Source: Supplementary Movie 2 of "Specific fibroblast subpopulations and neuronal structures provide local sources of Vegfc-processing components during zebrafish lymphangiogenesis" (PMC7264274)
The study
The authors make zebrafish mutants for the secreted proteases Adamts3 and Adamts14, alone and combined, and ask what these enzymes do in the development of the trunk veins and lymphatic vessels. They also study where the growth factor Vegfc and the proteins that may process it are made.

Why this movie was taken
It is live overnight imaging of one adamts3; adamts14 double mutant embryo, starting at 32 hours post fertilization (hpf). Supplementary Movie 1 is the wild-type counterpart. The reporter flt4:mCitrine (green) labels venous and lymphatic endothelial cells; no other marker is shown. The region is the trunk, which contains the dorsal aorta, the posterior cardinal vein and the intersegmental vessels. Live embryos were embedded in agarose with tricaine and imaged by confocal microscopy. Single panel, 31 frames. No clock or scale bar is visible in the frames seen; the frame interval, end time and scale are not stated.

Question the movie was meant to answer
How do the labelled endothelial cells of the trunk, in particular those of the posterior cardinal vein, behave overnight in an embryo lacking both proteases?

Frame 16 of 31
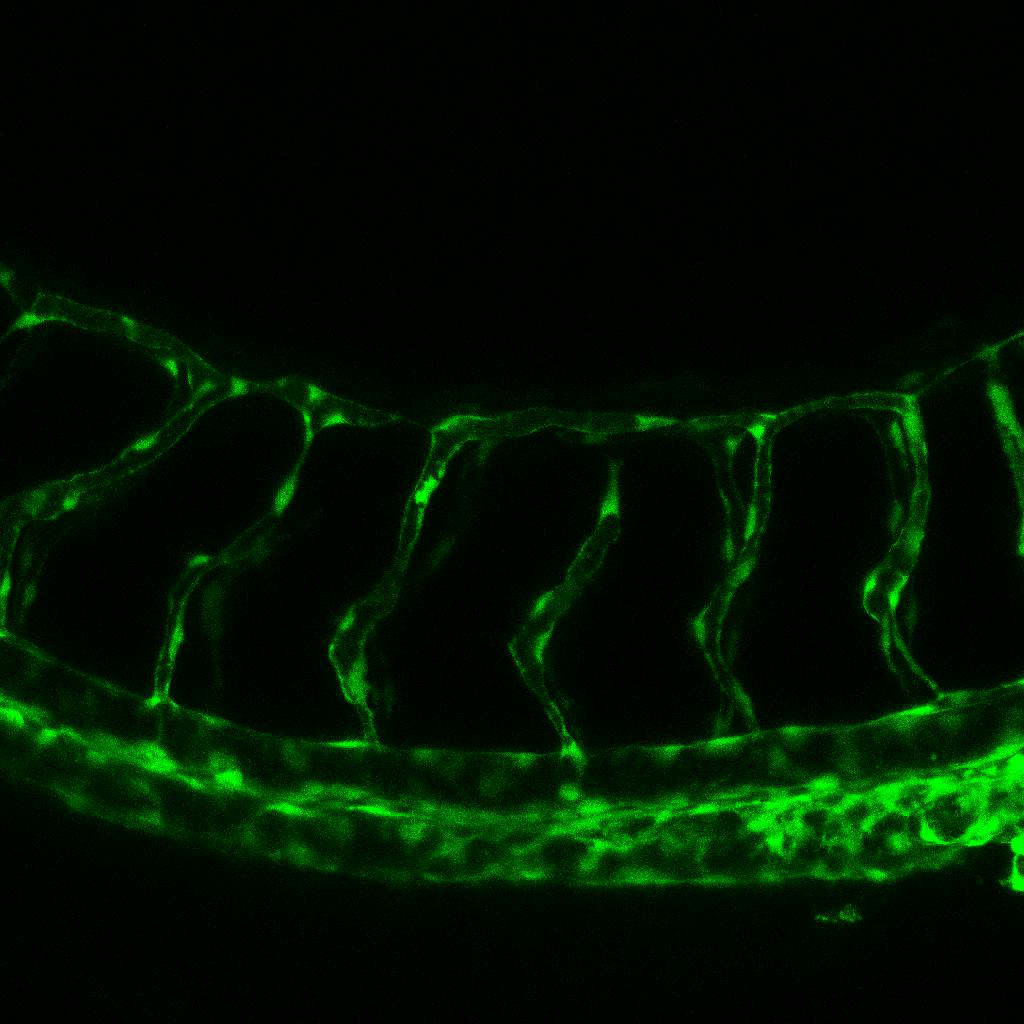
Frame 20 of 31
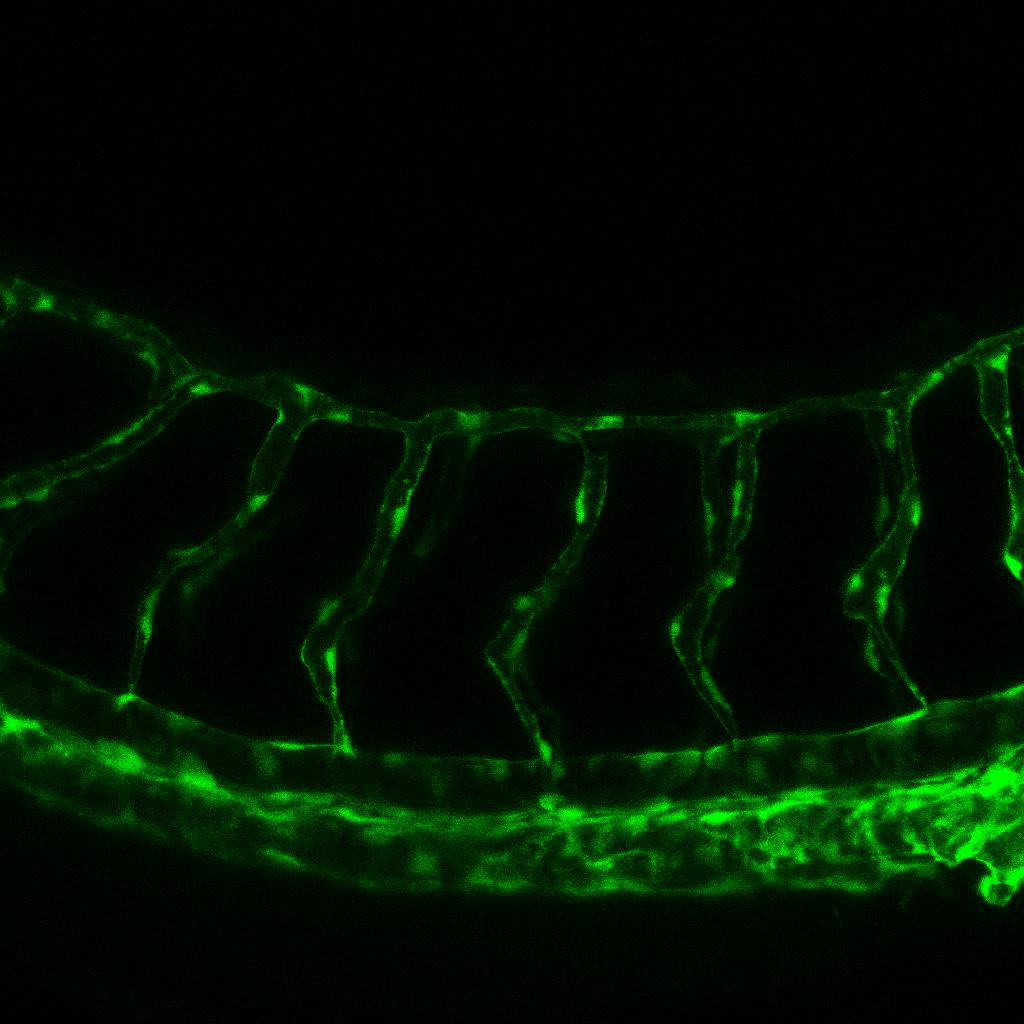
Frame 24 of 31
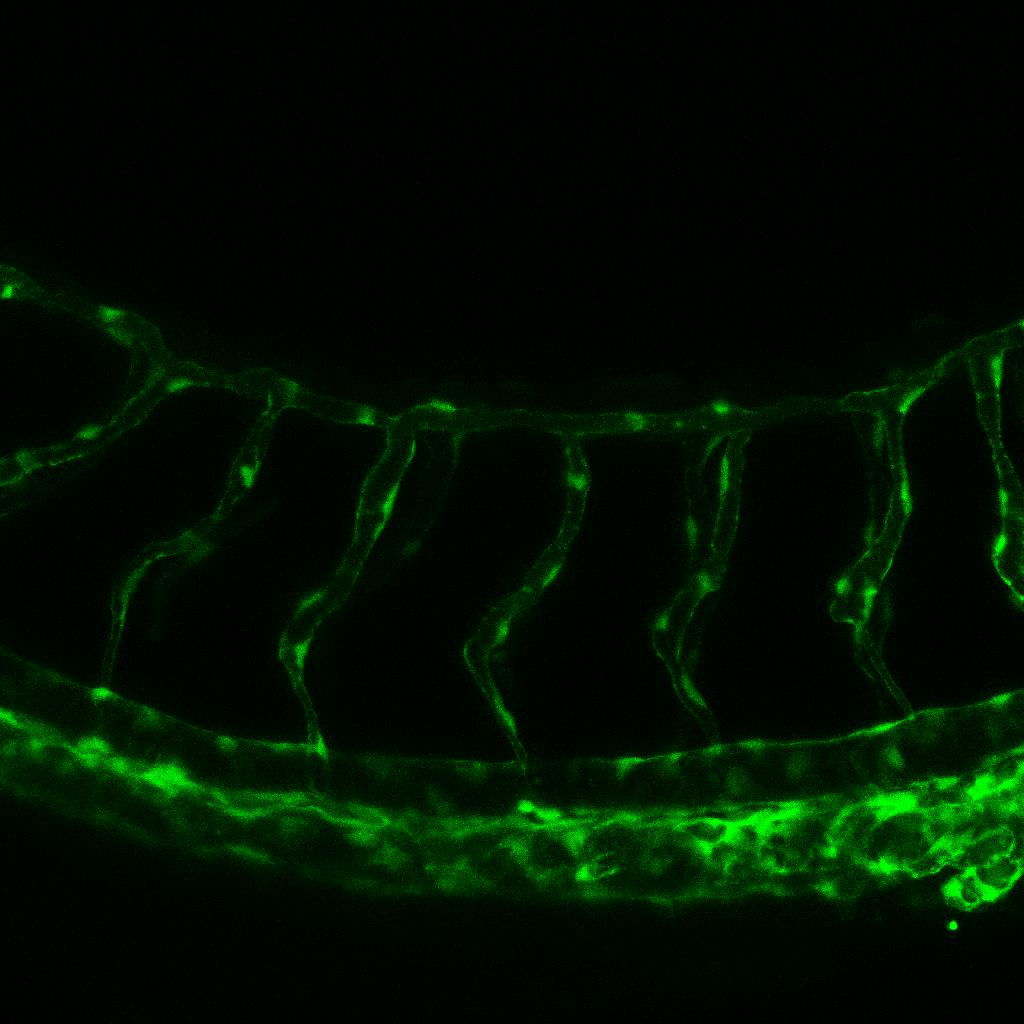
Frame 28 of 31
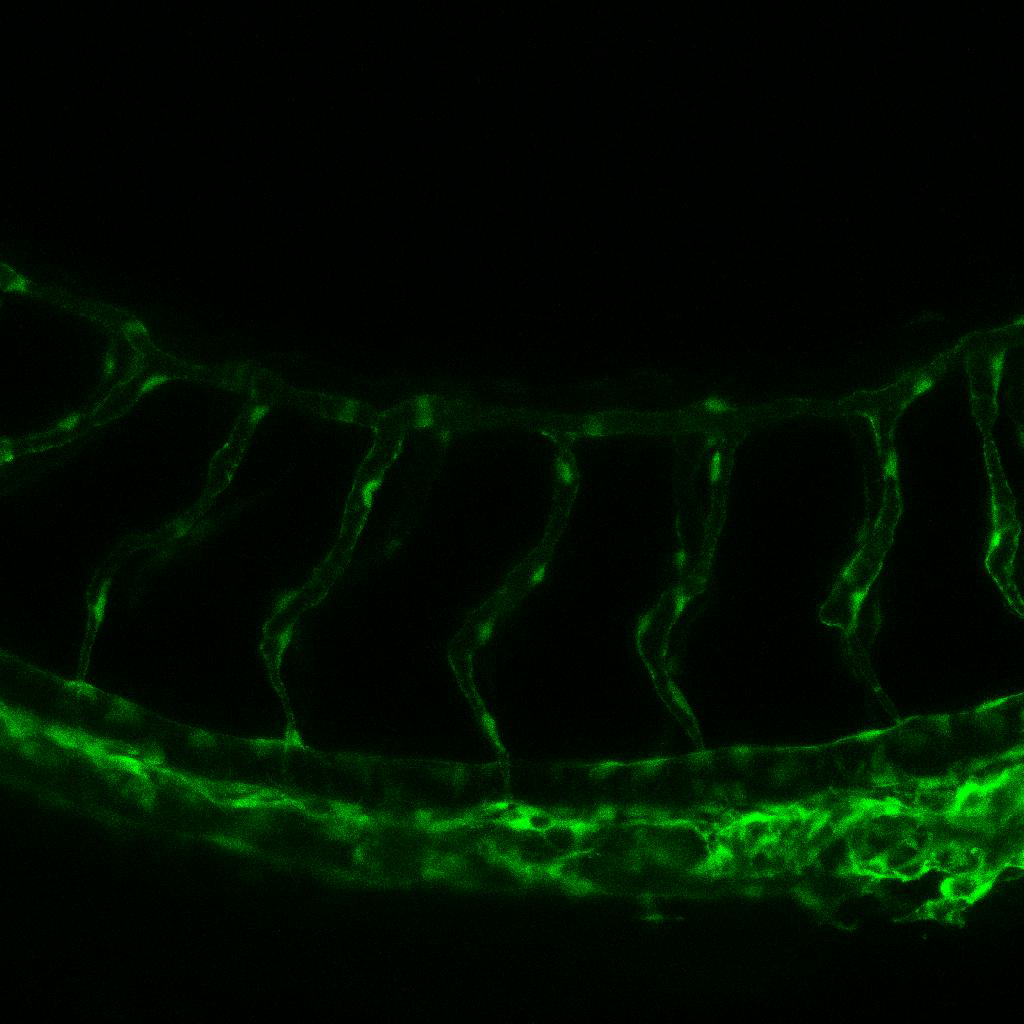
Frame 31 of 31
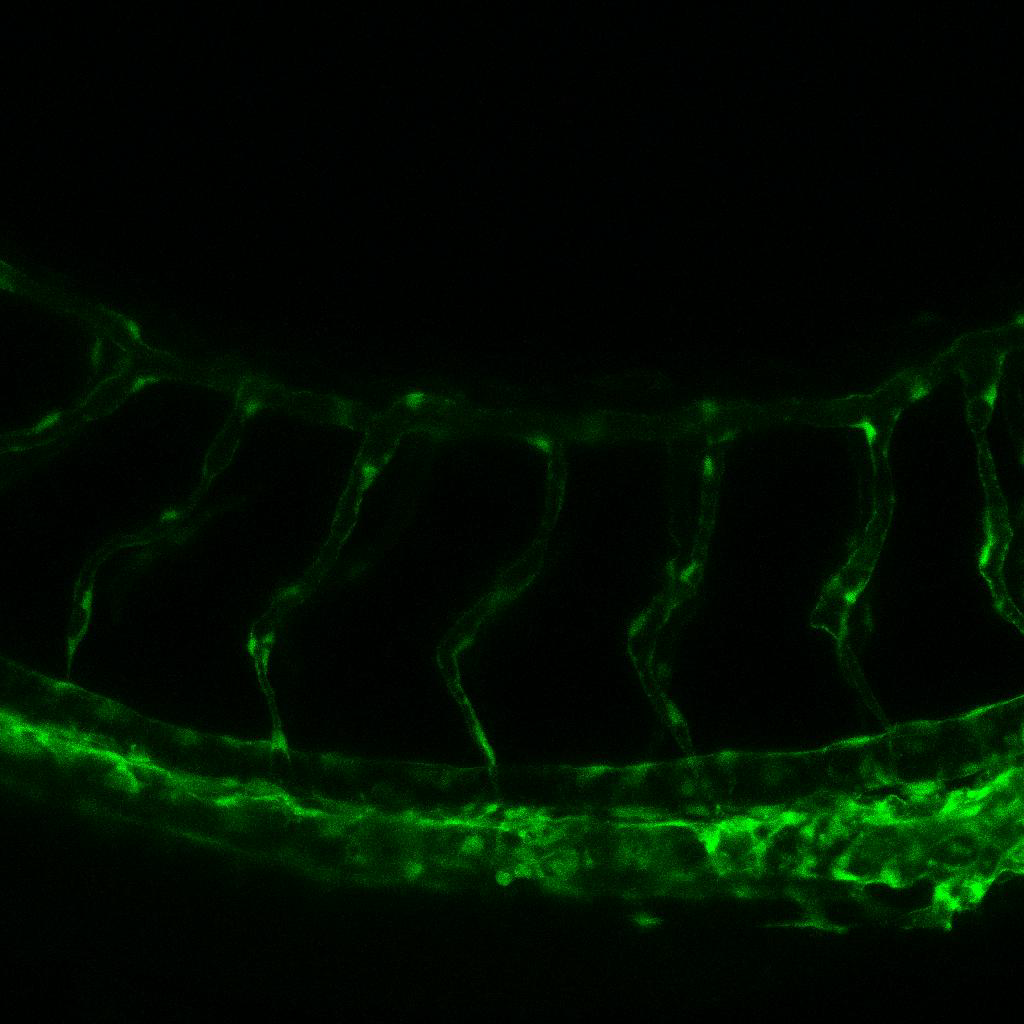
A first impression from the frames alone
The only repeated candidate vein contact forms under the vessel that was last to connect dorsally. Seen: from about frames 13-16 a knob sits on the venous roof below this root. A limb links root and knob by frames 21-22, breaks by frame 24, and a slender link in line with the vessel spans the aorta again from about frame 27. No cell body moves through it. This is also the vessel that stayed short of the roofline until about frames 17-24, so for much of the movie it had no complete dorsal outlet. Known from other work: flow and Notch state bias intersegmental vessels toward arterial or venous fate. Inference: a vessel with little flow may stay permissive for venous contact, so a thin artery-derived or residual venous connection might form without normal Adamts-dependent sprouting. The association rests on one vessel, and the root may simply attach to the aorta's flank.

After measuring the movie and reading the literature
Strands seen across the aorta below vessel roots
In a fish embryo that cannot make its usual vein sprouts, a thin strand appears across the image of the aorta below one slow-growing trunk vessel, but shorter-lived strands and similar blobs appear below neighbours too, and this single-colour view cannot show whether any of them reaches the vein.

In zebrafish, vessels between the trunk segments first grow from the aorta. Sprouts from the cardinal vein later join about half of them and turn them into veins. Embryos without Adamts3 and Adamts14 should make no such sprouts. The first reader saw a vein contact under the one vessel slowest to reach the dorsal roofline, and proposed that little flow kept it open to the vein.

What would decide this is missing. The movie is one projected colour, with no depth, arterial marker, junction marker or blood channel. So contact with the vein can be neither shown nor excluded.

A strand is there. In a test that counts only narrow ridges in line with a root, the slow vessel alone, 1 of 5, keeps one through the last six frames, 26-31; it exceeds the highest control position in four of them. An earlier link at frames 21-22 is a different object: a limb lying to the right, which breaks into specks by frame 24. The late strand looks two-walled at 27-29.

It is not the only one. All five roots pass the test in some frames. Blobs lie in the aorta's outline beneath three of five roots, and a second vessel has a thin strand at frames 14-16. The knob also begins inside the aorta's outline, not on the vein. The base of the slow vessel narrows, but so do three of the other four, so that is no evidence for a special event.

Other double mutants in the paper show how an artery could give this picture. In Supplementary Movie 6 an arterial root crosses the aorta's outline and seems to open on its flank, with round double-labelled cells on the aortic floor. Roots also end below the aortic roof in Movie 7 and Fig. 1l. The paper counts no intersegmental veins in 11 mutants.

The nearest known result is Geudens 2019: without vein sprouts, about 38% of vessels show thinning, reconnection, cell death or detachment at the aortic root. The breaking limb resembles that; the strand that becomes clearer with time does not fit plain regression. I give aortic root and wall, with some remodelling, about 50%, and a true thin vein link about 20%.

The cause is untested. It rests on one vessel, which had reached the roofline by about frame 20, before the late strand; and most wild-type primary vessels are not perfused before sprouts arrive. Cross-sections of the original stack at frames 21-22 and 26-31 would settle where the strand ends.

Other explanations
1. True thin link from vessel to vein without a normal sprout (about 20%). For: in line and sustained at 26-31 in 1 of 5 roots, two-walled at 27-29. Against: the paper scores zero intersegmental veins in 11 double mutants; no bright venous body enters as in wild type; no depth data.
2. Rare residual secondary sprout with the knob as its base (about 10%). For: the knob lies below the root and its excess over the aorta rises from 1.7 at frame 8 to 8.4 at frame 24, though dimming of the aorta inflates this. Against: the blob starts inside the aortic silhouette and does not rise; two other roots have similar blobs.
3. Chance overlap of unrelated cells, for example an aortic-floor blood-forming cell, or a far-side vessel (about 20%). For: other roots pass the same test in some frames. Against: the late strand is continuous with the vessel over 6 frames.
Low flow from late dorsal connection as cause: untested, n = 1 vessel, and the late strand follows dorsal connection.

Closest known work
Nearest: PMC6737902 (Geudens 2019, opened). ccbe1 morphants, with Vegfc processing impaired and no secondary sprouts: 38.2% of vessels show thin membrane, lumen collapse and reconnection, cell death at the base, or detachment from the aorta. Same: no sprouts, changes at the aortic root. Differs: many vessels with arterial and junction markers; here one vessel, one colour. Left as new: only a possible vein-directed strand in the protease mutant, unproven.
PMC6294260 (Weijts 2018, opened at passages): venous flow after connection drives vein remodelling; a sprout is present there. 
PMC8205915 (grb2b, opened at passages): 39% of positions have thin filopodia or bigger sprouts without outcome; those come from the vein. 
PMC8977097 (Svep1) and PMC11136496 (aortic floor cells): not opened, abstracts only.

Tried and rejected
Base narrowing as evidence for an event at this root: rejected, 4 of 5 roots narrow. 'Only root with a strand': rejected; every root passes in some frames and V2 has a visible strand at 14-16. First ridge test allowed offsets up to 20 px and caught broad blobs (V5, V2 and V6 above its null maximum in some frames); repeated in line, where blobs still score in early frames. First roof tracing failed after frame 12, replaced by hand-seeded tracing. The automatic knob finder jumped in frames 7, 11, 12 and 30; the depth kymograph saturated and was not used.

